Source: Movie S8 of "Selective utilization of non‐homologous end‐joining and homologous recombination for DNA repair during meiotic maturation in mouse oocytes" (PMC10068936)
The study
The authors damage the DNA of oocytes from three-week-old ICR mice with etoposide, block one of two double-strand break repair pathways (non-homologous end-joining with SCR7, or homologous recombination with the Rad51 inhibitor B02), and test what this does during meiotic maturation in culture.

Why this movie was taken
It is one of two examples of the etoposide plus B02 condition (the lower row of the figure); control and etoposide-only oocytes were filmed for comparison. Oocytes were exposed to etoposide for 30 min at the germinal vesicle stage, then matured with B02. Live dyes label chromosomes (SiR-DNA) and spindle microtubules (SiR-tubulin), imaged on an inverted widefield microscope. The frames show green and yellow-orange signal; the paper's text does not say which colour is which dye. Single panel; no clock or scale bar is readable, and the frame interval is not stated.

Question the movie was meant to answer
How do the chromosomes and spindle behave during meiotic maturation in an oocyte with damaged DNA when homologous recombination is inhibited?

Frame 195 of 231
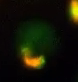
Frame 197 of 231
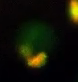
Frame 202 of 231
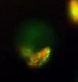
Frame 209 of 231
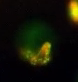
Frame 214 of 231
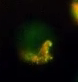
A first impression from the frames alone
SiR-DNA clumps reappear along the former midzone after the sets looked cleanly parted, and their parent set is uncertain. At frames 178-195 SiR-DNA sits almost wholly in two end caps, with a dense SiR-tubulin bundle between them. By 202 many clumps line the bundle's sides and inner end, and by 209 they form a broad base close to the retained patch. The original outer cap can be followed round to the array's tip, where it is still a cap at 209. The base clumps therefore need another source. They may have slid back from the outer cap along midzone microtubules. They may be lagging chromosomes or fragments hidden until the saturated bundle dimmed. They may have come from the retained side before the furrow closed. The second explanation would mean the apparently complete segregation was not complete. Scattered chromosomes in control polar bodies (earlier notes) keep this from being clear evidence of damage.

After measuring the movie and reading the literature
Polar-body chromosomes spread out after the division
After this damaged mouse egg cell divides, chromosomes expelled into the small polar body end up as scattered clumps along leftover spindle fibres; one undamaged cell and two other damaged cells do something similar, so the clumps need not mean the chromosomes failed to separate, although where each clump came from could not be tracked.

Which set each clump came from could not be tested: the movie is 78 x 82 pixels, one plane, compressed. What follows is what can be said short of that.

When a mouse oocyte divides, half its chromosomes leave in a small polar body. Here the two sets part around frame 176, each a cap on a dense bundle of spindle fibres. The first reader saw DNA clumps later line that bundle and argued that they needed a source other than the outer cap, so segregation might have been incomplete.

The clumps are real in this oocyte, appearing at 197-202 and forming a broad base by 207-214. Two premises fail.

First, the midzone was not empty. A central green peak stands 26 grey levels above its flanks at 176 and 178, 13 at 181 and 2 at 183. Green is never clipped. The peak is absent in the control and etoposide-only oocytes and weak at most in the other B02 oocyte, so it is clear in 1 of 4. It agrees with the lagging the paper already reports (Fig 5B-C).

Second, another source is not required. The cap cannot be followed through 185-188. At 183 it held about 4600 units of green excess; the later array holds 4200-4800, about 1000 of it within 5 pixels of the tip. Against this, the cap measured only 1700-2600 at 190-195, so the signal about doubled afterwards. Refocusing could do that, and so could DNA unmasked as the bundle dimmed.

The best evidence is comparative. Clumps on the polar-body bundle follow cap formation in 4 of 4 oocytes filmed, including the single undamaged control, which parts cleanly. S8 has a wider base and slightly more peaks (9-13 against 4-10), but one oocyte cannot make that a treatment effect.

I put the spreading cap at about 60% as the main source and lagging material at about 28%. Transfer from the egg's set is unlikely, since it remains a separate patch while clumps form. Age is a further caution: undamaged three-week-old oocytes lag in 92% of cases in a preprint.

The paper prints this array at 12 and 14 h and reports the lagging. Only the descriptive point about polar-body clumping is undiscussed there, and two searches found no direct match. The finding is ordinary. One caution remains: the paper does not say whether polar-body clumps entered its lagging counts.

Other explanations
(a) Lagging chromosomes or fragments left in the bundle. For: midzone excess at 176-181, the twofold rise in signal after 195, and the paper's mean of about 11 lagging chromosomes per oocyte at anaphase in this condition (Fig 5B). Against: excess nearly gone by 183 with green unclipped; no clump traceable from 181 to 200; S7, the same treatment, has clumps with little or no midzone peak. About 50% that one or more contributes; about 28% that they supply most.
(b) Clumps came from the egg's retained set before the furrow closed. For: the base abuts that patch at 207-214. Against: the patch stays a separate ball while clumps form at 200-205. About 7% as main source.
(c) Visibility only: bundle red falls from 255 to about 204 at 197-200 and the array tilts, so signal already there is revealed. Very likely explains part of the suddenness, and is compatible with either source.
(d) Lagging from juvenile age rather than damage: three-week-old mice lag in 92.2% of undamaged oocytes in another lab. Not separable here; this paper's control is about 5%.
(e) Bleed-through of tubulin dye into green (both dyes are SiR-named; channels not described). The more saturated control bundle shows no central peak, but S8 may have been displayed with higher green gain.

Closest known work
Nearest: PMC10068936 (source, opened): same oocyte; reports anaphase I lagging and prints the clumped array; does not discuss the polar body.
PMC13192740 (2026 preprint, opened by passages): live 3-week-old undamaged oocytes, 92.2% lagging, 16.6% polar-body retraction; same age, no damage, no polar-body clumps in the passages read.
PMC11754672 (opened by passages): etoposide+B02 gives misaligned and fragmented chromosomes, 78% of fragments centric; same treatment, no anaphase or polar-body tracking in the passages read.
PMC3220673 (opened by keyword, no matching passage). PMC6680117 and PMC5665484 (abstract only).
Left as unreported in what I found: only the descriptive point that polar-body chromosomes break up into clumps on the leftover bundle in 4 of 4 oocytes. Two searches for it gave no direct match, which is weak evidence of absence.

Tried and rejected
Compared S5, S6 and S7 with S8 frame by frame. Green minus 0.6 x red as a DNA map turned the bundle black and was replaced by 0.45 with slopes 0.45-1.0 tested. Absolute midzone level (64 in S8, 6 in control) was rejected as evidence because S7 and S8 carry green haze; only centre-minus-flank was used. The angular profile is not tracking, since the centroid moves. The peak counts did not separate treatments. Clumps could not be tracked one by one.

